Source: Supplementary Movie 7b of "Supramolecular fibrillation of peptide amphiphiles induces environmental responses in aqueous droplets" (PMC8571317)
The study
The authors load water droplets in oil with a soluble peptide precursor and add octanal, which reacts with it to form a peptide amphiphile designed to assemble into fibres. They study what this reaction does inside droplets and to their surroundings. There are no cells.

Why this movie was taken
It belongs to a set with different fluorescent dyes. Here the dye is zwitterionic Rhodamine B (red), treated as external to the droplets; the methods give its concentration as 10 µM in the water phase. The droplets contain the anionic peptide, buffer at pH 6 and Thioflavin T (green, brighter when bound to β-sheet peptide assemblies). The oil is dodecane with the surfactant Span 80. Octanal is added to the emulsion on a slide; its point of addition and the delay before the first frame are not stated. Single-panel, two-colour epifluorescence; played at 150x real time, 5 frames per second, so about 30 s per frame and about 22 min in all. No clock; scale bar 50 µm.

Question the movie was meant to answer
After octanal is added, how do the green and red signals and the droplets themselves change, if at all, over time?

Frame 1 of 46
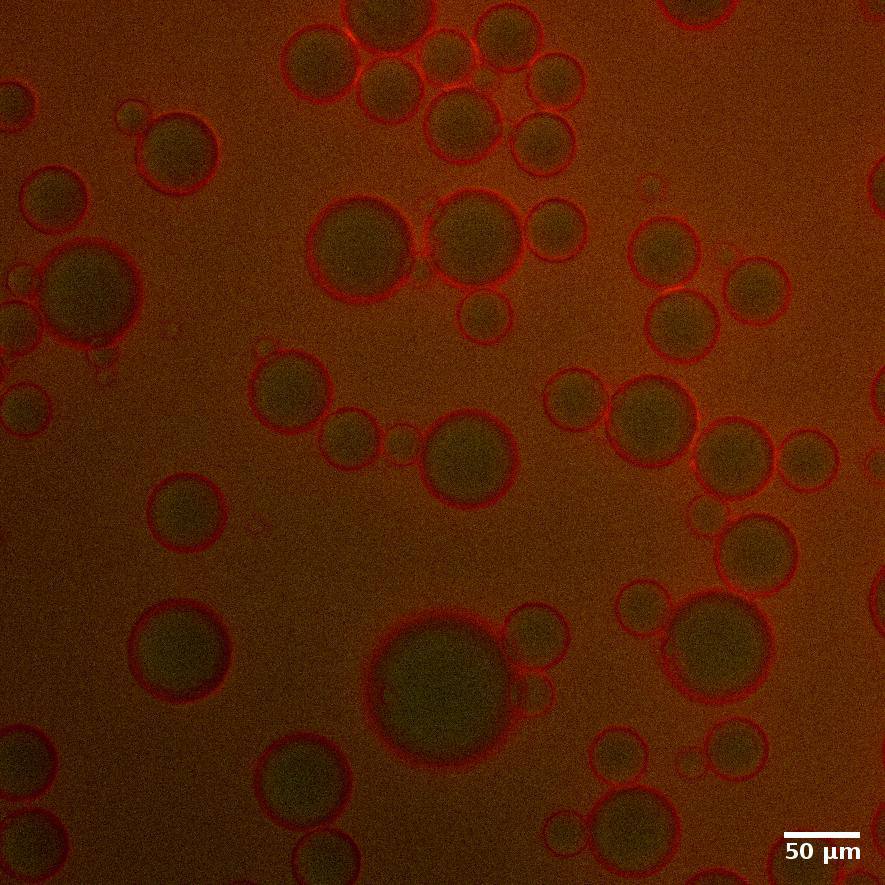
These water-in-oil droplets act as cell-sized reaction compartments. Each holds an anionic, soluble peptide at pH 6 with Thioflavin T, and Span 80 coats the interface and keeps neighbours from merging. Octanal is oil-soluble, so it should reach the peptide through that interface. Joining its alkyl tail to the peptide makes an amphiphile that can stack into β-sheet fibres, where bound Thioflavin T brightens. The experiment asks whether assembly occurs, where it begins, and whether it changes the droplets or their exchange of rhodamine B with the surroundings.

For now the droplets look largely unreacted, although octanal may already be present. Thioflavin T gives a weak, diffuse glow through the droplet interiors, with no resolvable fibres or bright shell, as expected if most peptide is still soluble. The droplets are round, mostly about 20–70 µm across with one near 100 µm, and they touch in chains and clusters without fusing, so the surfactant film is holding.

Rhodamine B signal is stronger in the oil and at droplet rims than inside. This fits an external dye, perhaps enriched at the Span 80 interface, though refraction at curved edges and out-of-focus light could contribute. The methods' water-phase concentration leaves its starting location uncertain.

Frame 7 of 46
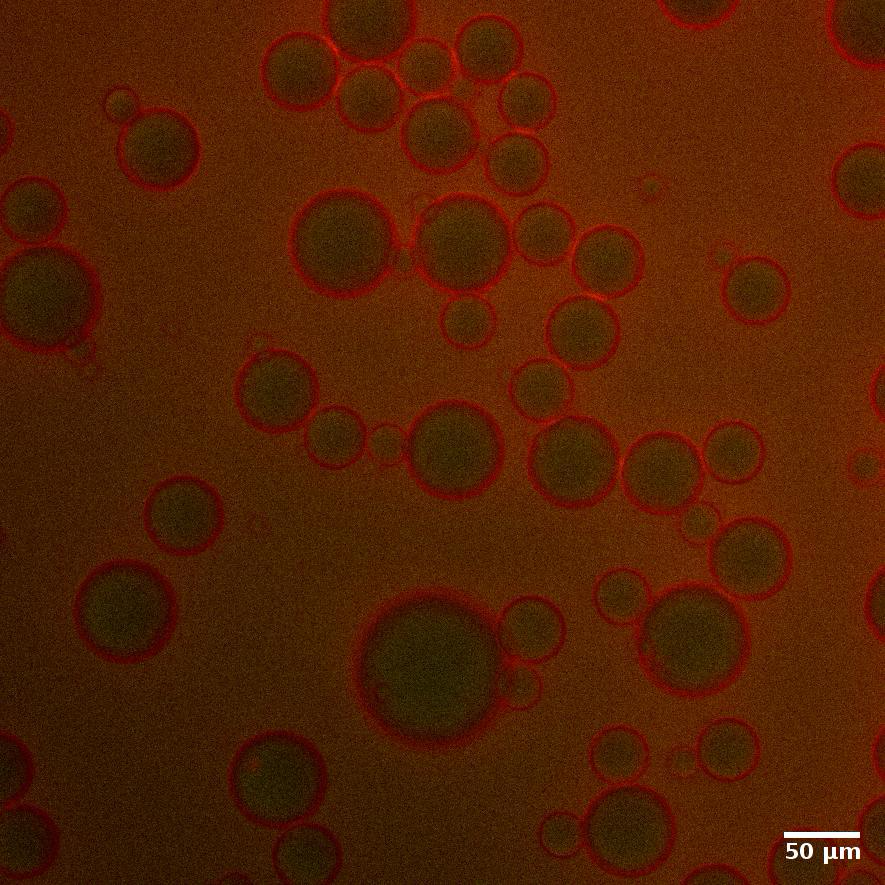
Over these three minutes or so the droplets rearrange, while their chemistry shows no visible progress. Nearly all the droplets that move go toward the same side of the view. Most shift by about 10–20 µm, much of it in the first 30 seconds, and a touching pair and the chain below it travel 35–55 µm. The pair meets the central cluster by about frame 5, linking cluster, pair and chain into one string, and then movement slows. Several droplets hardly move, so the whole view is not simply shifting. A directed flow in the oil probably carries the free ones, perhaps set up by adding octanal, while the stationary ones may be resting on the glass. An interfacial-tension gradient pointing the same way is also possible, and the frames cannot separate these causes.

The new contacts hold without fusion and the droplets keep their sizes, so the Span 80 film still resists coalescence. Thioflavin T remains dim and diffuse, giving no sign of β-sheet fibres, and rhodamine B is still weaker inside than in the surroundings. Peptide may already be reacting, but too little has assembled to detect.

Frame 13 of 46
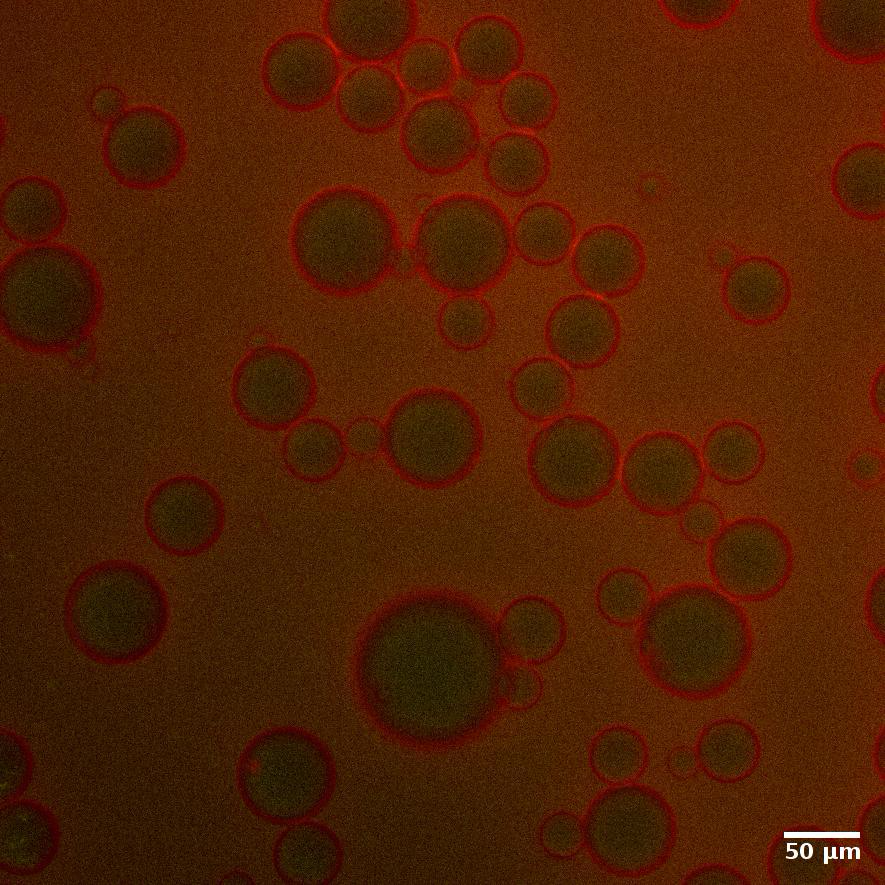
Assembly may be starting, but only locally. By frame 13, two touching droplets cut off by the edge of the view contain small bright Thioflavin T specks that were not visible at frame 7, while almost all others keep their dim, even glow. These specks could be the first β-sheet clusters, in the droplets that met octanal earliest or received most of it. Fibre assembly commonly has a lag followed by rapid growth from nuclei, so a patchy start would be plausible. They are too faint to resolve as fibres, and only persistence and spread to neighbours would confirm them.

Elsewhere, most droplets have now stopped. A four-droplet chain stays still until about frame 10, then bends and shortens over roughly a minute, its largest member shifting about 15 µm while contacts hold. The few others that still move mostly creep 7–10 µm toward the same side as before, with one droplet near that side drifting about 5 µm the opposite way. A weakened oil flow or interfacial gradient fits this better than stage drift. No droplets fuse, and rhodamine B remains weaker inside.

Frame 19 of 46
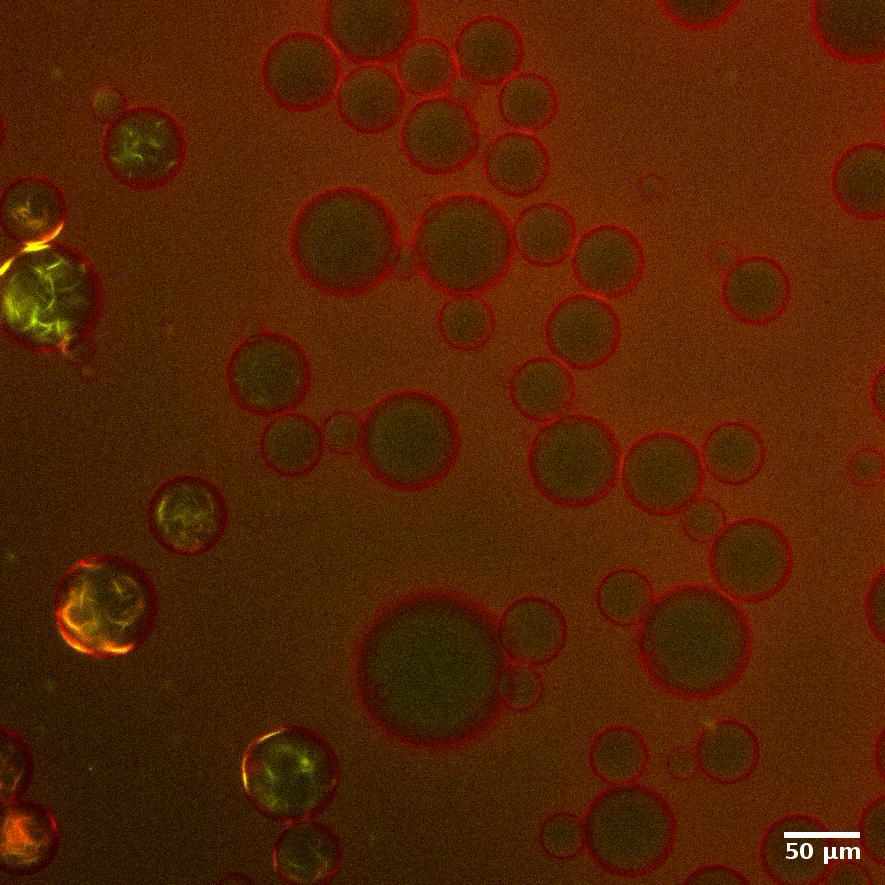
Assembly is now unmistakable and sweeps inward from the side where the first specks appeared, so those specks were early β-sheet assemblies. The corner droplet brightens first, then the large isolated droplet and the touching pair beyond it. By frame 19, droplets farther in contain fibres or faint specks, while the far half stays dim. This order suggests octanal spreading through the oil, each droplet assembling once enough amphiphile forms. The switch is abrupt: the isolated droplet goes from uniform to fibre-filled within one 30-second frame, as expected for nucleated growth. Its fibres concentrate along the rim facing the advance, and the pair lights first at its contact, consistent with amphiphile forming at the interface.

Rhodamine B follows Thioflavin T by roughly 30–90 seconds on the same fibres, so the dye probably enters and binds them; energy transfer from Thioflavin T could add to the shift. Droplets keep their sizes without fusing. A still-dim chain drifts about 15 µm toward the reacting side, perhaps by interfacial flow.

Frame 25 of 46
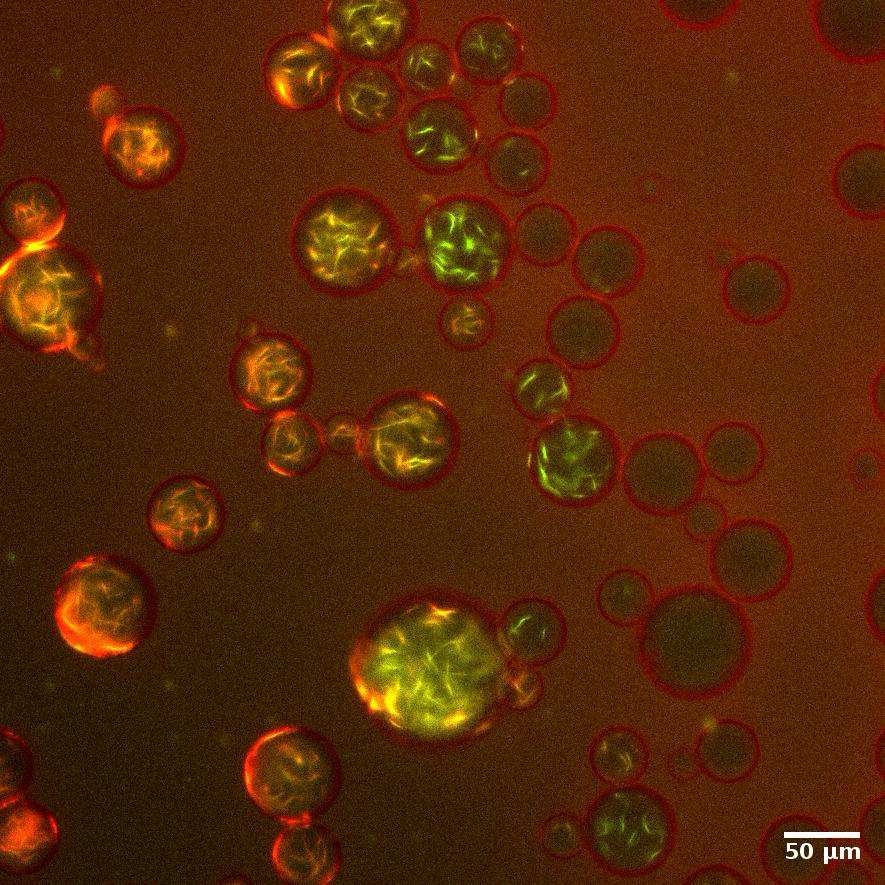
Assembly is now a front crossing the emulsion. Over about three minutes it advances roughly 230 µm, or 1.3 µm/s, leaving only the far third without clear fibres. Position more than size sets the order: the largest droplet fires before the small neighbour on its far side, supporting octanal arriving through the oil, perhaps slowed as droplets consume it. That large droplet goes from faint specks to dense β-sheet fibres within about a minute, with many of the first short fibres near its edge, as expected if amphiphile forms at the interface.

Rhodamine B then builds up on those fibres, most strongly on the side facing the advance, while the surrounding oil darkens as the front passes. Together these favour dye being drawn from the oil and bound by the fibres. Thioflavin T in the large droplet jumps within about a minute and then nearly levels off, still creeping up, while rhodamine keeps climbing. The fibres therefore gain rhodamine without an obvious loss of Thioflavin T signal, which gives no clear sign of energy transfer or dye competition. Droplets barely move, keep their sizes and do not fuse.

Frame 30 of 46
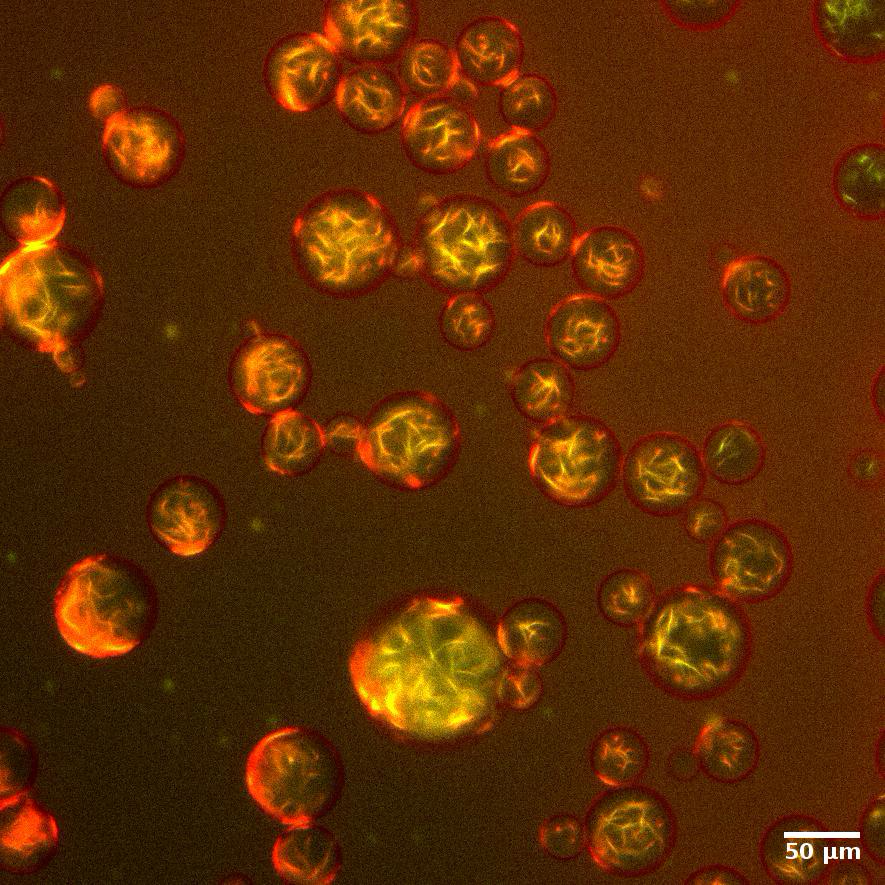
The assembly front has nearly finished crossing the view, advancing about 200 µm in two and a half minutes, much as fast as before, so octanal supply has not obviously slowed. Almost every droplet now holds β-sheet fibres, except a few at the far edge and one tiny droplet among reacted neighbours, which perhaps holds little peptide or lies out of focus. In a large droplet in the far third, fibres first appear near the rim, become dense within about a minute and leave a dim centre, strengthening the case for amphiphile forming at the interface.

Newly formed fibres gain rhodamine B within about 30–60 seconds, and the oil darkens behind them, so dye uptake tracks assembly. Rhodamine-rich caps also grow at rims and droplet contacts. In some early-reacting droplets, labelled material gathers toward one side, suggesting that fibres or bound dye redistribute after forming. Most droplets barely move, and none visibly fuse or change size.

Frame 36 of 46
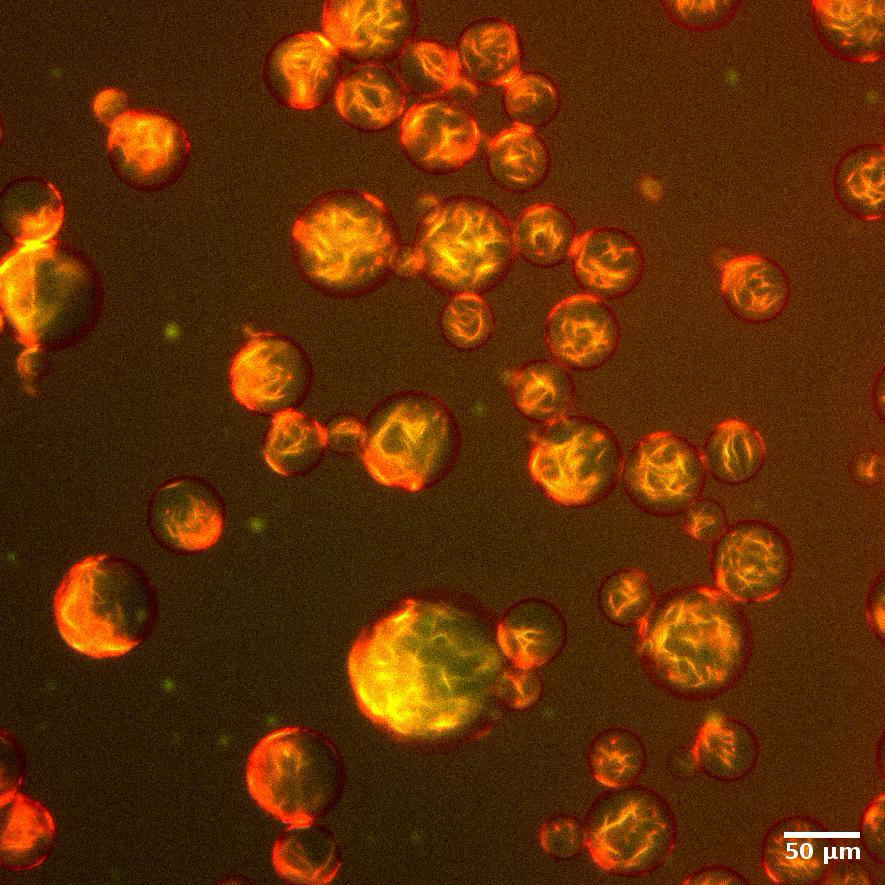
Assembly has reached the far edge, and the emulsion now shifts from forming fibres to rearranging them. The edge droplets that were dim or only Thioflavin T-labelled now hold rhodamine-rich fibres, and the far oil darkens further, so dye uptake continues as the front leaves. The tiny dim droplet remains an exception. A few small specks in the oil, unresolved as droplets, have also brightened steadily behind the front, more in Thioflavin T than in rhodamine B. They may be very small droplets or assembled material outside the large ones.

Fibre networks become coarser. In one small late-reacting droplet, a few oblique threads turn and become a set of brighter, roughly parallel strands within about two minutes, implying reorientation and probably growth or bundling. In older droplets, material gathers asymmetrically: the largest droplet and the one at the edge beside its cluster keep bright material mainly on the side the front came from, while their far sides fade. Fibres may be sticking together and anchoring at that interface, or internal flow may carry them. One small droplet instead concentrates material away from that side, so rotation may contribute.

Two small satellites, joined in a row to an early-reacting edge droplet, swing 25–30 µm around it while the fibres inside draw away from its far side. The droplet may be turning, or its contracting network may pull on them. Most other droplets barely move and none visibly fuse.

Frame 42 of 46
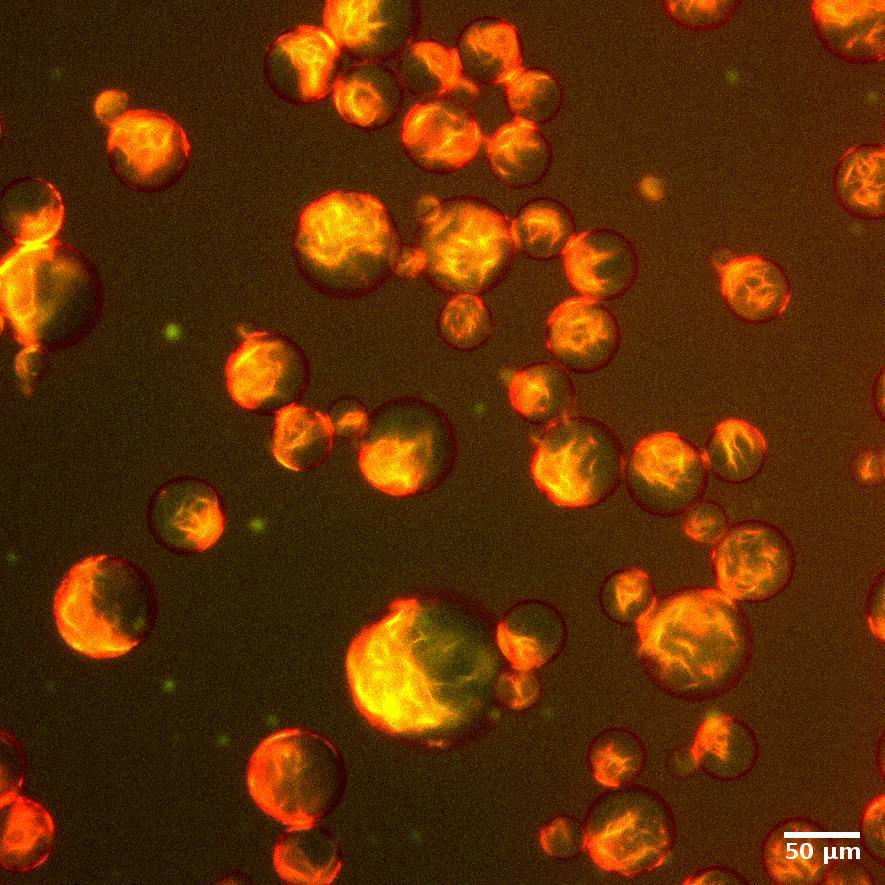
The fibres are now collecting on one side of many droplets, in a second stage that trails the assembly front. In one mid-emulsion droplet, an open fibre loop spanning the interior tightens within about 90 seconds, then settles over the next 90 seconds into a dense mass against the side the front came from, leaving a cap poor in fibres. Several mid-emulsion neighbours also clear on one side, while most of the earliest reactors, already lopsided, barely change and some far droplets keep spread networks. This order suggests a delay after assembly. One small early reactor is an exception: its fibre mass is still shifting round the rim.

Fibres probably stick together and contract while anchored to the interface, although internal flow or droplet rotation could contribute. The side varies: some droplets clear on the side facing the front's origin, or gather fibres near a neighbour. In the upper cluster, two touching droplets draw labelled material into a pointed contact. Supply direction therefore cannot alone explain the polarity, which weakens my earlier emphasis on the front-facing interface.

Rhodamine B stays with the fibres and the oil keeps losing it, by close to a tenth on both the near and far sides, so uptake probably continues after assembly. Most droplets shift only a few micrometres, with no clear fusion or size change.

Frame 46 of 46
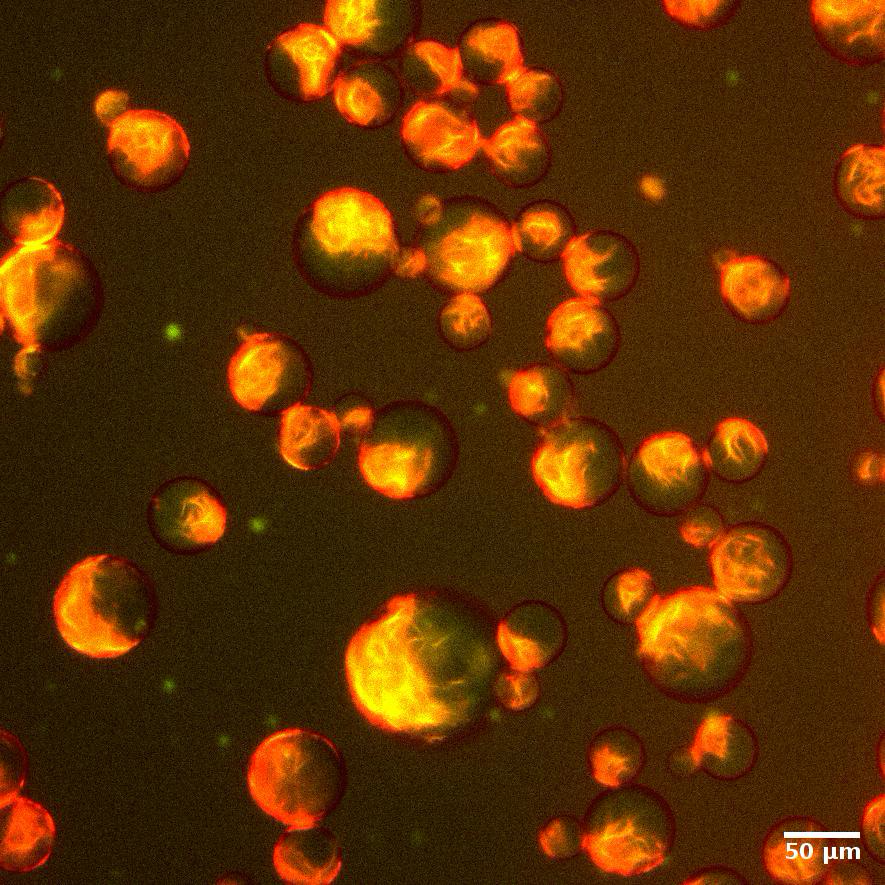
Fibre networks are still contracting as the movie ends, and neighbouring droplets contract towards different sides. In a large mid-emulsion droplet, a network filling most of the interior withdraws within about a minute, then tightens slightly, into a compact, brighter mass against one rim, clearing over a third of the droplet in view. Its large neighbour starts later, pulling fibres off the opposite shoulder over the next minute. The fibre mass shrinks and brightens while the droplet outlines hold, which favours existing fibres bundling and expelling water, as in gel syneresis, over dissolution or rotation alone. Unequal attachment to the interface probably sets the side; internal flow remains possible.

Most early reactors barely change and some far droplets keep open networks, supporting the delay after assembly. The delay is not strict: a loop in a small isolated droplet, which reacted early, is only now closing, and at least one large far droplet has begun to clear on one side. Thioflavin T and rhodamine B remain on the fibres, and rhodamine in the oil is still falling slightly. Most droplets stay put, though a small member of a chain moves several micrometres as its neighbours' fibres draw in, with no visible fusion or size change.

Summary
Each water droplet is a small reactor. Soluble peptide waits inside, octanal arrives through the oil, and their product, a peptide amphiphile, stacks into β-sheet fibres that light up Thioflavin T. For about 6 min the interiors stayed dim while many droplets drifted, mostly toward one side. First specks appeared in edge droplets on that side by 6 min (frame 13). By 9 min several droplets held fibres, and a front crossed the emulsion at about 1.3 µm/s, reaching the far edge by about 15 min. Individual droplets switched within 30–60 s, often from the rim, as expected for nucleated growth fed through the interface. Rhodamine B built up on the fibres 30–90 s after Thioflavin T while the nearby oil darkened, so the fibres probably draw dye out of the oil. From about 12 min in the earliest droplets, and through 22.5 min elsewhere, many networks bundled and contracted to one side. A few small specks in the oil also gained Thioflavin T signal. Span 80 kept droplets separate, with no visible fusion or size change.

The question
The movie answers this clearly for the sequence and partly for the cause. Thioflavin T goes from diffuse to fibrous (frames 13–30). Rhodamine B goes from weaker inside than outside (frames 1–13) to concentrated on fibres and rims (frames 25–36). The oil, steady at first, darkens behind the front and is still losing signal at the end, down by about 30% across the view, while its Thioflavin T background stays flat. That order argues against uniform bleaching and favours uptake, although the dye's starting location is uncertain. A companion rhodamine B movie shows the same oil depletion sweeping with the reaction. Droplets move early, then largely settle, while their contents become lopsided (frames 36–46). The study's no-octanal control, in enzyme-loaded droplets with other dyes and over a shorter time, shows no fibres, which supports octanal as the trigger. The rhodamine signal saturates in many late droplets, so this movie cannot give the amount transferred, and nothing in it reports what drives the motion.

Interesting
1. Fibre networks contract to one side, and neighbours choose different sides. This could be bundling with water expulsion, steered by uneven interfacial anchoring, loosely like a contracting cytoskeleton but without motors. I am confident of the asymmetry, less of the mechanism. Confocal stacks with tracer beads would separate contraction, flow and rotation; varying salt or surfactant would test bundling and anchoring.

2. The front keeps a nearly steady speed, and position predicts when a droplet fires far better than size does. Droplets may consume octanal and delay their neighbours, but simple diffusion from a source a millimetre or so outside the view could look similar, and the source distance is not given. I am sure of the speed, unsure of the cause. Varying droplet density, peptide and octanal, or including peptide-free droplets, would test this.

3. Between frames 1 and 13 the displacements, up to about 55 µm, are nearly all toward the side where assembly later begins, whereas droplets in the no-octanal control hardly move. Octanal gradients may create interfacial-tension flow, though bulk flow from adding octanal is equally possible. I am unsure. Peptide-free droplets, oil tracers and octanal added from the opposite side would distinguish them.

